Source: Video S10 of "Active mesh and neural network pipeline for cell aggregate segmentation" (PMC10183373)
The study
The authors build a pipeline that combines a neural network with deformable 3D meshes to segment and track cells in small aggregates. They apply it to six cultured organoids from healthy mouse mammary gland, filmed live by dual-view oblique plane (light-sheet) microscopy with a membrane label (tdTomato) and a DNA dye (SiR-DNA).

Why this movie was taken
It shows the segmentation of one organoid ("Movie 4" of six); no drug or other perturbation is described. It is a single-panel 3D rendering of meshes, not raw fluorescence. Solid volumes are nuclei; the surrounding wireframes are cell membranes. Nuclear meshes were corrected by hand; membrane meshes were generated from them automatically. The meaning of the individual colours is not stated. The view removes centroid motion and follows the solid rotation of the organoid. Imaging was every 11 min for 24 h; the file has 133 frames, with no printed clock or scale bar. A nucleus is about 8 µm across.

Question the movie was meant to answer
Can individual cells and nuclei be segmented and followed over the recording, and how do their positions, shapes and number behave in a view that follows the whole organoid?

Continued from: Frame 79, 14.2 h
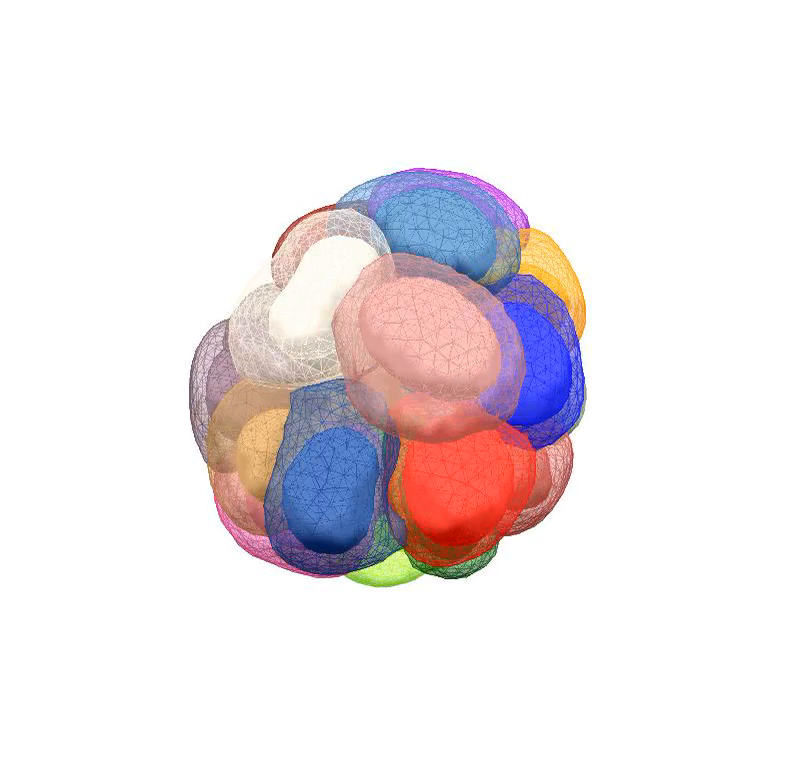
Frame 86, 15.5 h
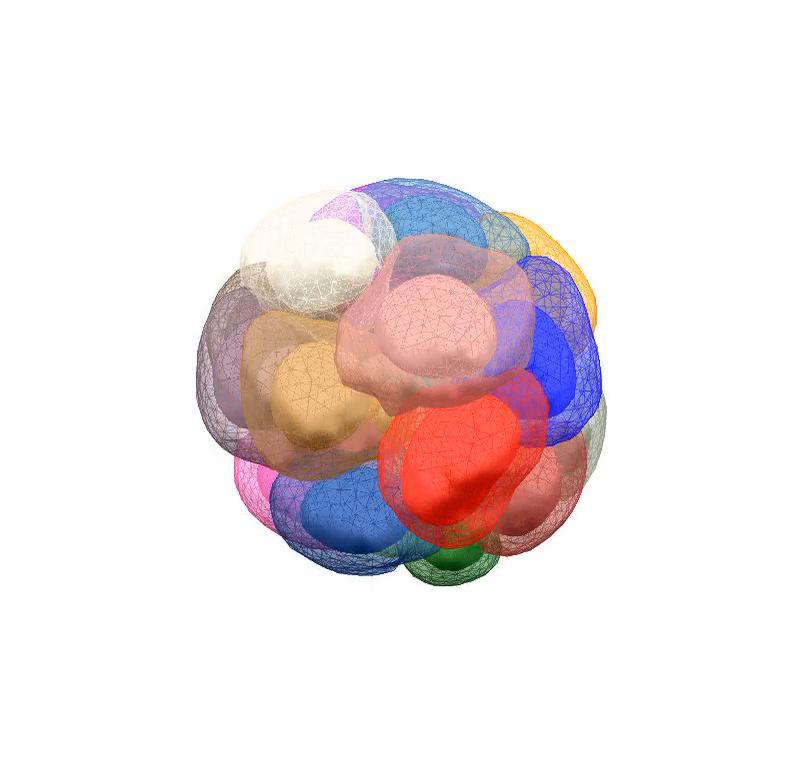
The central cell finishes its move by pulling in the narrow, nucleus-free rear behind its advanced nucleus. The rear shortens sharply between 14.2 and 14.5 h, and the cell is compact and near the bottom by 14.9 h. This supports crawling with actomyosin contraction at the rear, although squeezing by neighbours could help.

The retraction briefly opens a gap showing deeper cells at 14.5 h, and the left-flank cell it had partly covered spreads into it. That cell's nucleus points toward the gap, then rounds up by 14.9 h as the body broadens and meets the former top cell. A short-lived flank from the cell that came from the right rim helps close the gap at 15.1 h. The central cell thus loses surface contact with the former top cell, another neighbour exchange.

The left-hand cell withdraws upward and its waisted nucleus becomes a single compact ovoid, so the waist was temporary deformation. The former top cell's nucleus also rounds, probably as stretching eases. No visible nucleus divides.

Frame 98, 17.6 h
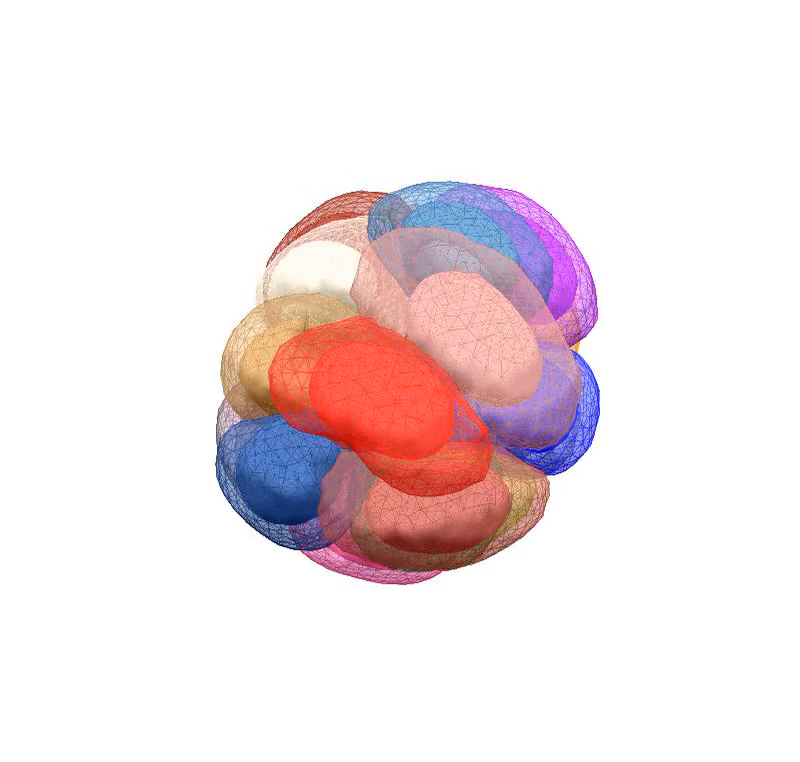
The cell that came from the right rim turns and climbs back through the surface layer, so its earlier downward course was not a fixed heading. From 15.8 to 16.2 h it swings from nearly lengthwise to transverse and pushes a flank over the bottom-left cell. At 16.2 h its nucleus is creased and sits behind that flank, but it is smooth by 16.5 h, so brief squeezing or a mesh error is likely.

The space it leaves briefly exposes a deeper bottom-rim cell. The bottom-right cell spreads across this space and meets the bottom-left cell by 16.5 h, its nucleus turning transverse too.

The fastest move follows 16.9 h. By 17.3 h a broad flank wedges between the left-flank cell and the former top cell, and by 17.6 h the nucleus catches up, stretched obliquely. Edge first, nucleus second again fits crawling. The former top cell's nucleus lengthens alongside, probably as both cells deform together.

Residual rotation may explain the rim changes, but not the nucleus shifting within its cell. No visible nucleus divides.

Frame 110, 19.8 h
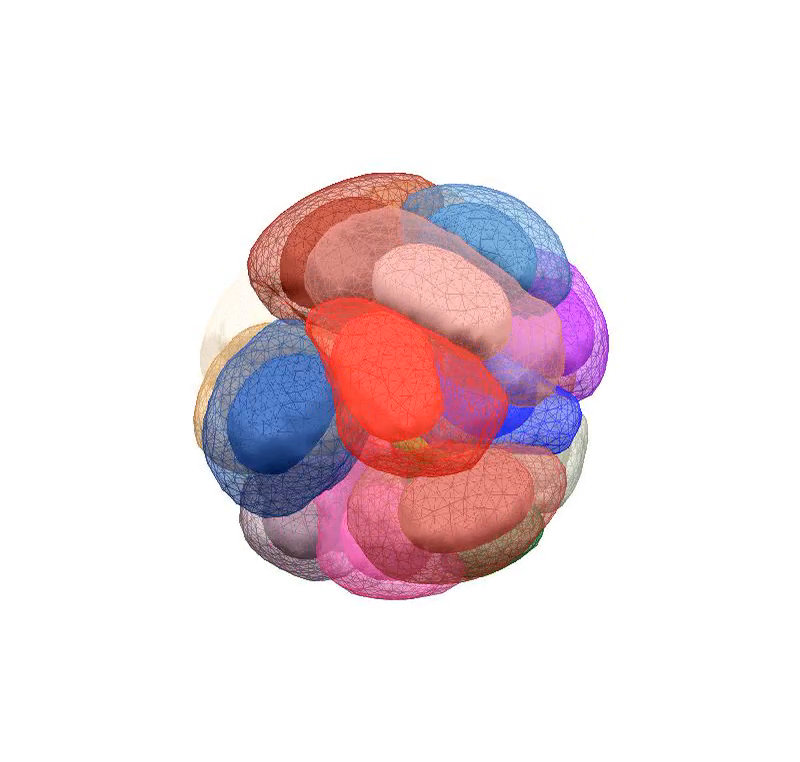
The cell that came from the right rim stops advancing and gives up some of its contacts as a neighbour moves up beside it. The bottom-left cell spreads upward along the left side between 18.0 and 18.4 h, covering the left-flank cell and narrowing the first cell's leading end to a tapered tip. By 19.8 h it has closed off most of the surface contact between those two cells. The first cell's nucleus swings from oblique toward lengthwise while its flank widens on the opposite side, so neighbour pressure probably reshapes it.

The fastest change, between 18.4 and 18.7 h, is the former top cell spreading a nucleus-free flank leftward as the left-hand cell recedes. Its nucleus tilts toward transverse but stays well behind, again fitting edge-first spreading.

The bottom-left cell briefly extends a ragged lower flank too, compacting by 19.8 h. Upper cells move left while the bottom-left cell climbs, so these exchanges are not one rigid turn, although rotation may expose cells at the lower rims. No visible nucleus divides.

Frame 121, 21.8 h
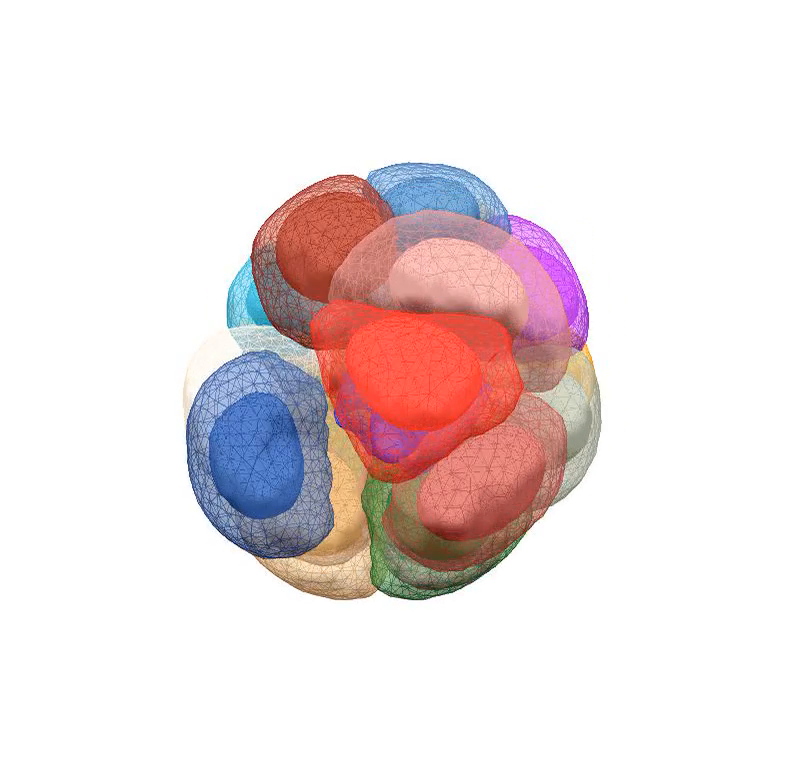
A deeper cell crosses beneath the cell that came from the right rim, so rearrangement reaches below the surface layer. At 19.8 h the deeper cell's exposed end lies on that cell's right. Most of this end withdraws by about 20.7 h, as a new edge appears on the other side. A lobe fills the left gap at 21.1 h but is pulled back under its neighbour by 21.3 h, leaving the deeper cell wholly covered, and a smaller edge returns at 21.6 h. Its nucleus, seen faintly through the overlying cell, shifts the same way. A probing edge, a trailing nucleus and a withdrawing rear fit crawling between neighbours.

The overlying cell extends a ragged lower flank from 20.5 h, then broadens into a wedge. Its nucleus stays oblique until 21.5 h and turns transverse by 21.8 h, probably following the new shape.

The bottom-left cell reverses its climb after 20.5 h, and by 21.8 h it has separated from the overlying cell at the surface. Its creased nucleus at 20.5–20.7 h remains one body. Below, two cells converge from opposite sides over the former bottom cells, which one rigid turn cannot explain. No visible nucleus divides.

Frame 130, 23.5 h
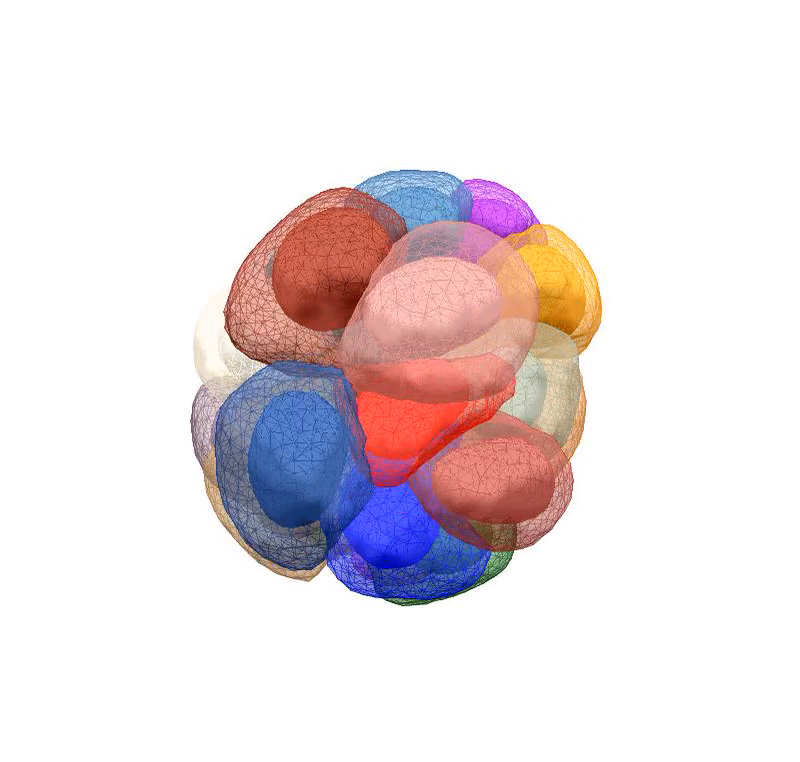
The deeper cell completes its passage beneath the cell that came from the right rim and comes out at the surface below it. Only its edge shows beside the overlying cell until 22.5 h. A ragged flank spreads out below by 22.9 h, and the nucleus follows from 23.3 h. By 23.5 h the body is broad and smooth over most of the bottom cell, which had briefly been exposed. Edge first, nucleus second again fits crawling, though neighbours may also squeeze it out. A covered cell can therefore regain a free surface, but whether it had lain in a true interior layer or only under overlapping neighbours cannot be told from outside.

The bottom-left cell widens toward the centre between 22.5 and 22.9 h and regains contact with the overlying cell, so their separation was temporary. That cell narrows, and its transverse nucleus becomes wedge-shaped, probably compressed between neighbours. The cell above then spreads down over its top by 23.5 h.

The upper-left cell extends a flank outward while its nucleus lags. Residual rotation may explain cells appearing and vanishing at the rims, but not this emergence. No visible nucleus divides, so the late changes reflect rearrangement rather than visible proliferation.

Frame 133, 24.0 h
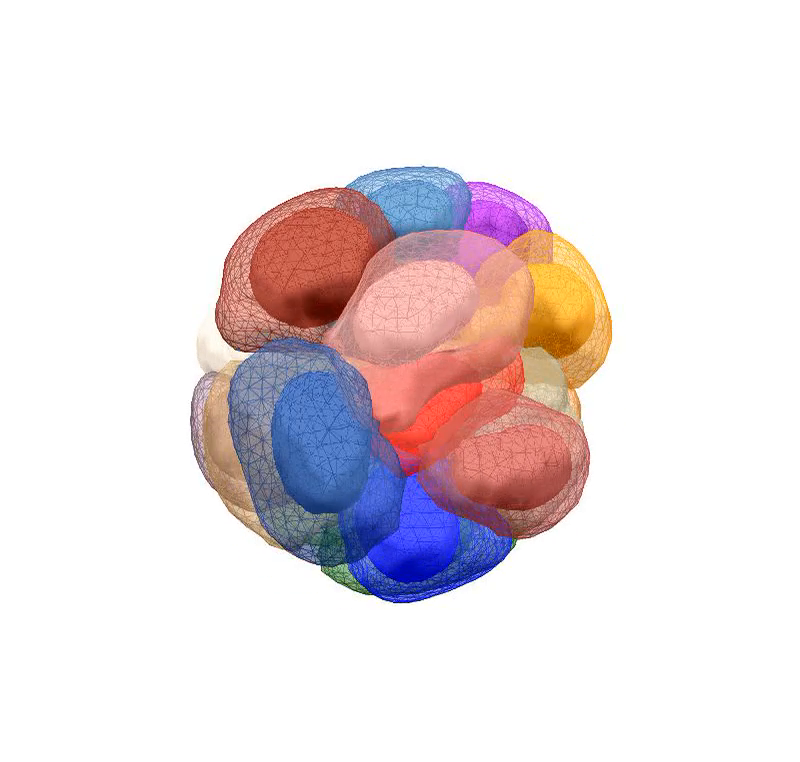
Three neighbours spread over the cell that came from the right rim and bury most of it, so it is losing its free surface on this side. The cell above pushes a flank down over it, tapering to a blunt tip by 24.0 h. The lower-right cell spreads toward the centre with its nucleus trailing at the far side, and the bottom-left cell leans in from the left. Only a narrow strip stays exposed. Nuclei lagging behind edges fit active spreading, although whether the covered cell itself moves inward cannot be seen from outside.

The bottom-left cell also sends a nucleus-free lobe over the newly emerged bottom cell, growing steadily from 23.6 h, so that cell's place at the surface is already being contested. Residual rotation may expose the left-rim cell.

The recording ends with a cohesive, rounded organoid whose cells are still exchanging neighbours and covering one another, with no visible nucleus dividing.

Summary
This mammary organoid behaves as a cohesive but fluid ball: adhesion probably holds it together while cells crawl, squeeze and spread past one another. It shows no obvious overall growth (the projected area only fluctuates, by about 8% either way), and no visible nucleus divides. Early on, facing cells exchange neighbours within about an hour (0–2.2 h). From 3.1 to 6.2 h the upper-right cell wedges through the surface layer, sending a tongue ahead of its nucleus and leaving a tapered rear. The outline alternates between lobed and rounder.

Many contacts then change hands. A right-rim cell moves down (10–12 h), the top cell spreads across its neighbour (12.4–14.2 h), and the central cell's nucleus advances before its rear retracts (13.1–14.9 h). The right-rim cell reverses course by 17.6 h. From 19.8 to 23.5 h a partly covered cell passes beneath it and emerges below, and by 24.0 h three neighbours largely cover the right-rim cell. Actomyosin contraction and actin protrusion are likely drivers, but neither is labelled.

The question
The movie answers this largely. Individual cells and nuclei can be followed over many frames, and the upper cell at 0.0 h can be followed to the centre (12.0 h) and then the lower left (24.0 h). In the companion recording that leaves rotation in, the whole organoid turns at roughly 60° per hour, about one turn in 6 h. In this view nuclei still shift coherently by roughly 15° per hour over one-hour windows, so rotation is mostly but not perfectly removed. Positions change beyond this, as comparing 0.0, 4.0, 12.0 and 24.0 h shows. Nuclei stay single and mostly ovoid but turn, stretch and recover (14.2–15.5 h, 17.6 h); membranes vary more. About 13–15 cells face this view at both ends; the turning companion view shows about 20 at both ends with no new one appearing, so cell number seems steady. Segmentation accuracy cannot be judged without raw fluorescence, and crumpled flanks or creases, such as the false second nucleus at 1.1 h, may be mesh errors.

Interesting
1. Membrane edges often lead and nuclei follow (12.4–14.2 h, 16.9–17.6 h). This could mean active crawling within the epithelium. I am moderately sure, because automatic membrane meshes and neighbour pressure could mimic it. Image F-actin and myosin, then inhibit Arp2/3 or myosin II and measure the lag.

2. The cell emerging at 23.5 h is the right-hand surface cell of 0.0 h. It is overlapped from about 13 h but keeps a free surface at the right rim until about 20.7 h, and is wholly covered from this side only briefly (21.3–21.5 h). It therefore probably slid under overlapping neighbours rather than rose from a lasting interior layer. Confidence is moderate; cross-sections measuring its depth and outer contact would decide.

3. Neighbour exchange continues for 24 h alongside fast collective rotation, without visible division. Human mammary alveoli also rotate persistently (PMC10903482), but here cells also shuffle within the turning ball, so a fluid-like state may not need proliferation. I am confident about the movement and fairly confident about the absence of division, since the cell count by eye is approximate. Count nuclei in the full volumes, and compare neighbour-exchange rates with rotation blocked or E-cadherin perturbed.

